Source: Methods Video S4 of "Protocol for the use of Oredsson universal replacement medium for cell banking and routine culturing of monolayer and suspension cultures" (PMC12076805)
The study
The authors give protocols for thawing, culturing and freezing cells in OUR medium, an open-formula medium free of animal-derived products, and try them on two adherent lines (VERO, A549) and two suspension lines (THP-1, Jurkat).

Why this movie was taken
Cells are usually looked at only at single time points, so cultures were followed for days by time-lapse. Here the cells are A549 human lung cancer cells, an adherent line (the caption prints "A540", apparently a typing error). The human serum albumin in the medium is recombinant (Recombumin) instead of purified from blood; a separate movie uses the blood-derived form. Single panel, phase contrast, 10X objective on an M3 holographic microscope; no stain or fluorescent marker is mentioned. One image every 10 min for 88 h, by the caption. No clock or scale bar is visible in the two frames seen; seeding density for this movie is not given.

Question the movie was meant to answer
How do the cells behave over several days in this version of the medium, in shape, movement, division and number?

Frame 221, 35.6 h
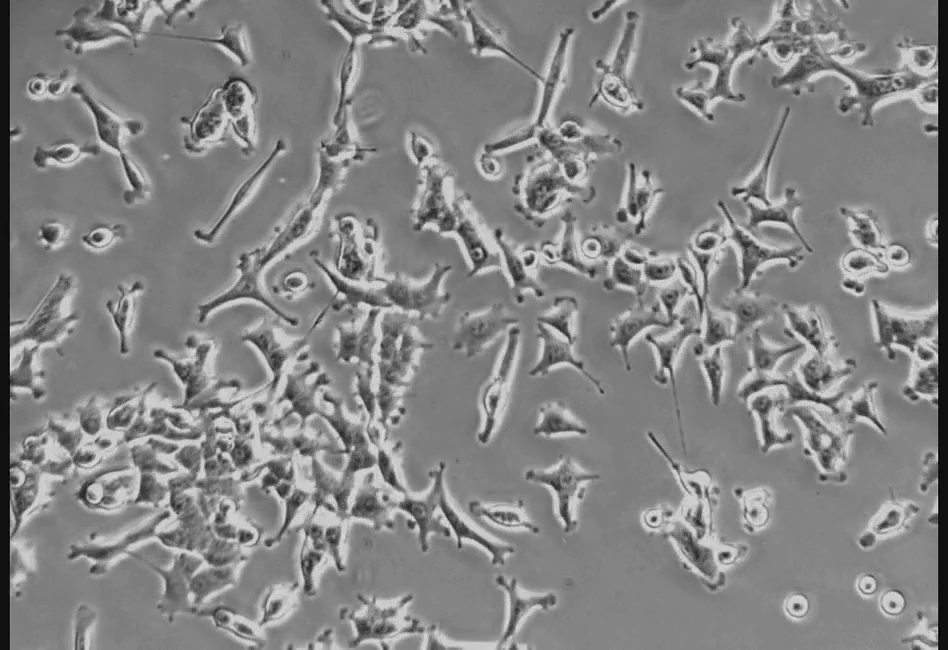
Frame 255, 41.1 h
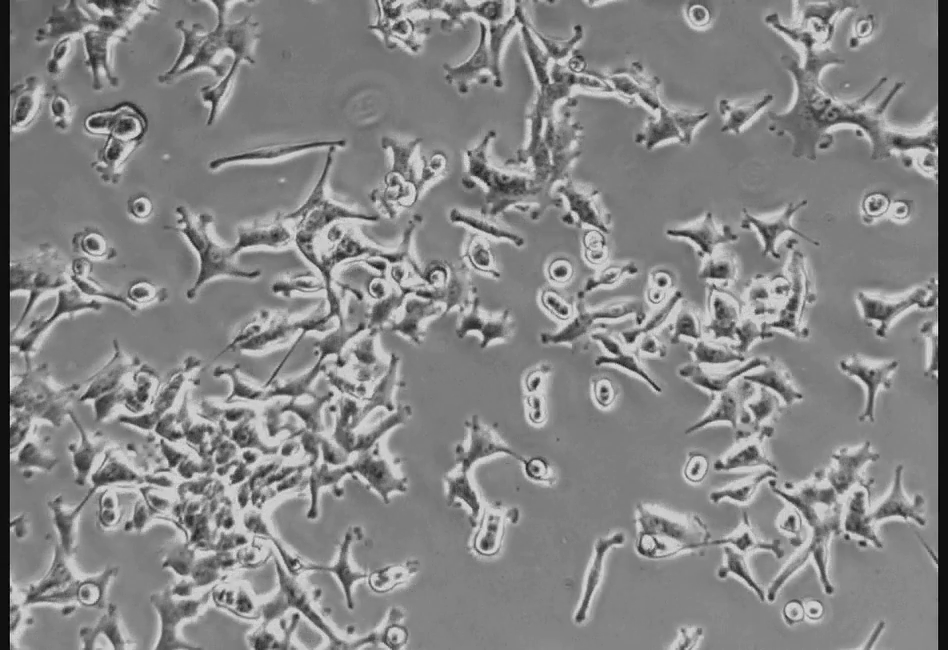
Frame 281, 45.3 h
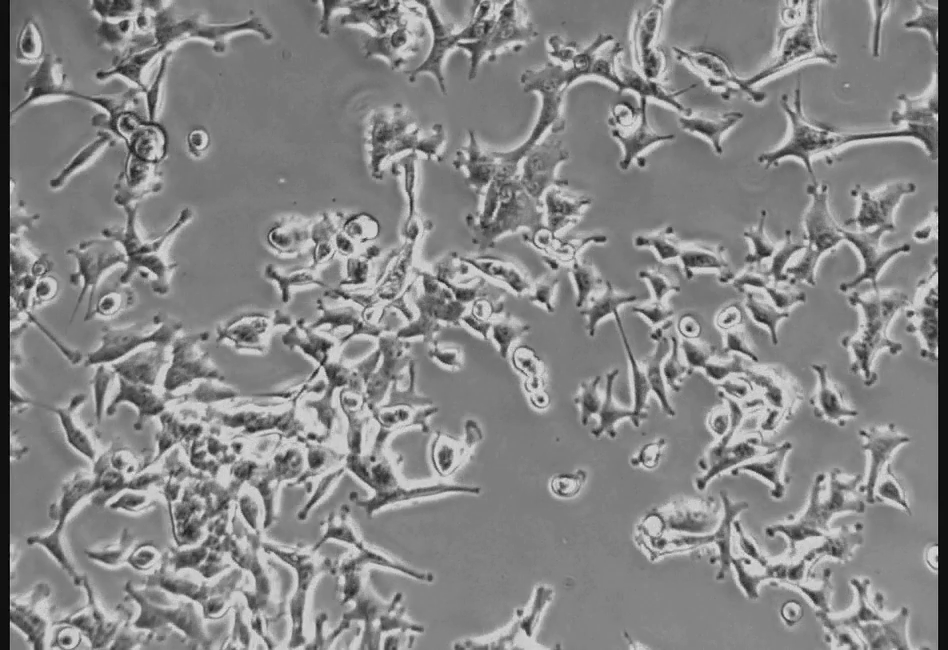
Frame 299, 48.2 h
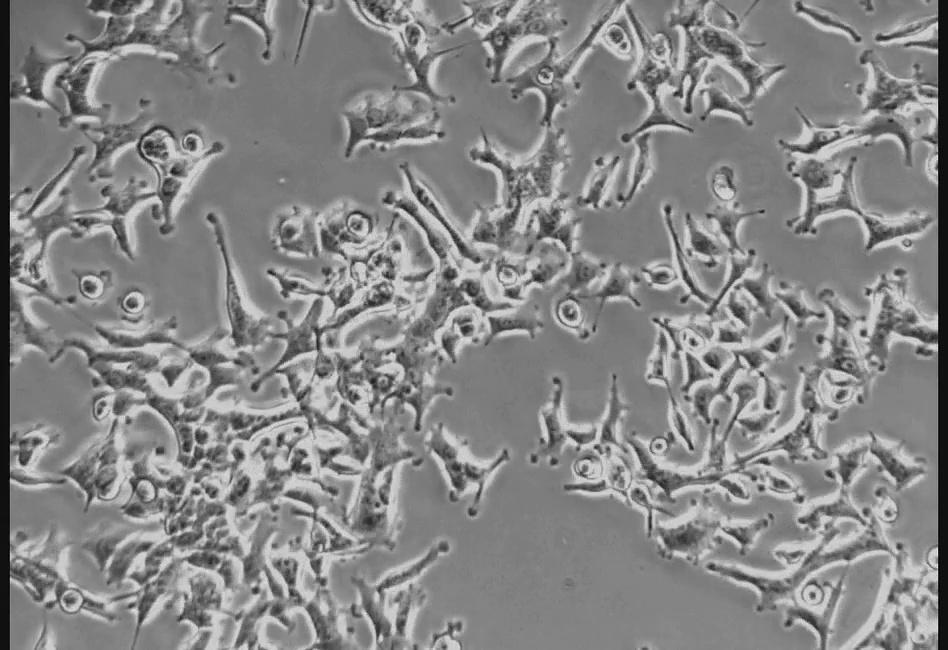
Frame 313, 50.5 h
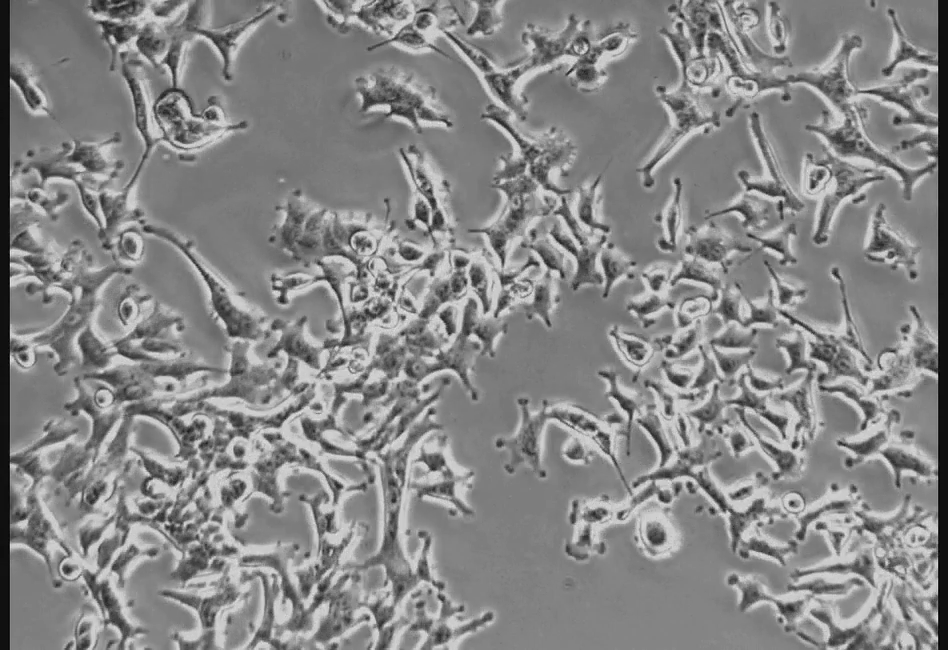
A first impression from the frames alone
A long-lived giant vacuolated cell that cycles between ringed sphere and lobes: cell-in-cell structure, macropinocytic vacuole, or trapped fluid?. Seen: from about 35 h, a body much larger than the mitotic cells stays near the upper-left group. It often has a thick dark outline where ordinary round cells have a bright halo. An inner ring or crescent shows at about 45, 54 and 60 h. It becomes spherical and lobed repeatedly without a visible division, and does not disintegrate by 88 h. Known from other work: entosis can give a rounded cell inside a vacuole with a crescent host nucleus, and RAS-driven macropinocytosis can engulf albumin and, in extreme cases, cause vacuolation. Inference: either would explain the inner ring and the cycling better than simple blebbing, which rarely lasts some 50 h. The macropinocytosis idea matters here because albumin is the variable being changed. A polyploid cell or a fluid-filled bleb also fits, and identity between frames is likely but not proven.

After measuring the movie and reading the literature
A rolling ball of probably several cancer cells
The one "giant vacuolated cell" in this film is a real, long-lived object, but played frame by frame it looks more like a small clump of lung cancer cells that rides on flat neighbours and alternates between a ball and lobes; no stain was used to prove it.

No test here can prove what this body is made of: the film is one unlabelled focal plane and one object (n = 1). What playback does show is a history that fits a clump better than a giant cell.

A549 cells are adherent, but in this film they crawl over one another and pile up. The body at the upper left is real. The film has no duplicated frames, and near-continuous sheets follow one body from about frame 184 to the end, although my automatic tracker lost it. As a ball it measures 36-42 px across with a rim far darker than background; at frames 466-471 about 48 px. Ordinary round cells are roughly 20-22 px, by eye only, since automatic sizing failed.

A compact group is already present at frames 144-200. A flat cell carries the rounded part at 228-256, a finger-like lobe projects at 234-275, a small round cell touches and separates at 222-231, and by 283-318 the ball is continuous with a neighbouring group. Of six lobed phases, two show several nucleus-like patches (316-318, 363-365) and two show internal boundaries (410-416, 447-456). Against this, all six ball phases listed have a smooth outline with no visible boundary, so a multinucleate cell is not ruled out. I put a multicellular clump at about 72%. The dark outline is probably a body standing above the focal plane; in the sister A549 movie, smaller bodies perched on other cells have such a rim. That is inferred.

The inner ring or crescent exists, but lasts mostly one to three frames and opens into lobes lying side by side. Overlap in projection is enough to explain it. Brief engulfment cannot be excluded; published entosis in adherent cells usually ends with the inner cell dying, which was not seen.

The albumin idea fares worst. No stable clear vacuole appears. Two cells with obvious vacuole-like compartments occur in the movie with blood-derived albumin. With one field per condition this is no evidence of a difference, but it gives no support to an effect of recombinant albumin. No equally large ball was found in the three other movies searched, with a crude ring score.

In the passages searched, the source paper does not discuss the object; its A549 figure plots growth only. A549 spheroids on non-adhesive gel and migration-driven aggregation of adherent cells are already described. What remains is one example on an adherent dish: a minor case of known behaviour. A nuclear and membrane label or a focus stack would settle it.

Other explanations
1. Cell-in-cell (entosis or engulfment) within the cluster for part of the time: about 14%. For: concentric views at 321-322, 326-328, 334, 338, 371, 382-388. Against: they last a few frames, change side and open into adjacent lobes; no inner cell is seen to enter, degrade and vanish. 
2. One polyploid or multinucleate giant cell: about 10%. For: several dark patches under one smooth outline at 363-365, and smooth balls in 6 of 6 ball phases. Against: origin from a group, internal boundaries in 2 of 6 lobed phases, cells in and out of contact. 
3. Giant macropinocytic vacuole linked to recombinant albumin: about 2%. Against: no clear compartment; vacuole-like compartments are obvious in 2 cells of the BLOOD-albumin movie. Their content is itself untested, and they could be engulfed cells or bodies. 
4. Fluid-filled bleb or trapped fluid: about 2%. Against: granular interior with dark patches, crawling and respreading. 
5. Imaging or file artefact: excluded for the object (neighbours look normal in the same frames); defocus may contribute the dark rim.

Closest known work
Nearest, PMC8074759 (opened): A549 cells form cohesive spheroids on non-adhesive poly-HEMA, with time-lapse holotomography of cells that repeatedly coalesce and repulse. Same: A549 cells cohering into rounded masses. Differs, and all that is left as new: a single clump among adherent cells on a dish, alternating ball and lobes for about 50 h. 
PMC3422298 (opened): migrating adherent cells (MDCK on laminin) collide, adhere for 4-10 h and aggregate, depending on motility. Same: aggregation by migration in phase-contrast time-lapse. Differs: other cell line, no riding ball. 
PMC10313884 (opened): same laboratory, medium and M3 microscope; keratinocytes gather into groups. Other lines, no A549 passage found. 
PMC5505699 (opened): entosis among adherent epithelial cells; most inner cells die inside the vacuole. 
PMC9267113 (opened): phase-contrast vacuoles in A549 after Jaspine B; the macropinocytic alternative. 
PMC11979229 (not opened): 3D tumour models in the same medium.

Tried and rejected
Automatic tracking jumped to a neighbouring cell at about frames 320-385 (a check gave no output). Threshold segmentation merged the body with neighbours, and a first rim tracer was misplaced in many frames; both discarded. The first dark-ring detector missed the target in frames where it is visible, so its zeros were discarded; a looser version was validated on the target. Automatic sizing of normal round cells failed three times. Interior brightness was not used to decide fluid versus cell, because halo makes it unreliable. Cell number in the body could not be counted. The ring-hit counts in the two albumin forms are not read as a difference: one field each, mixed false hits.

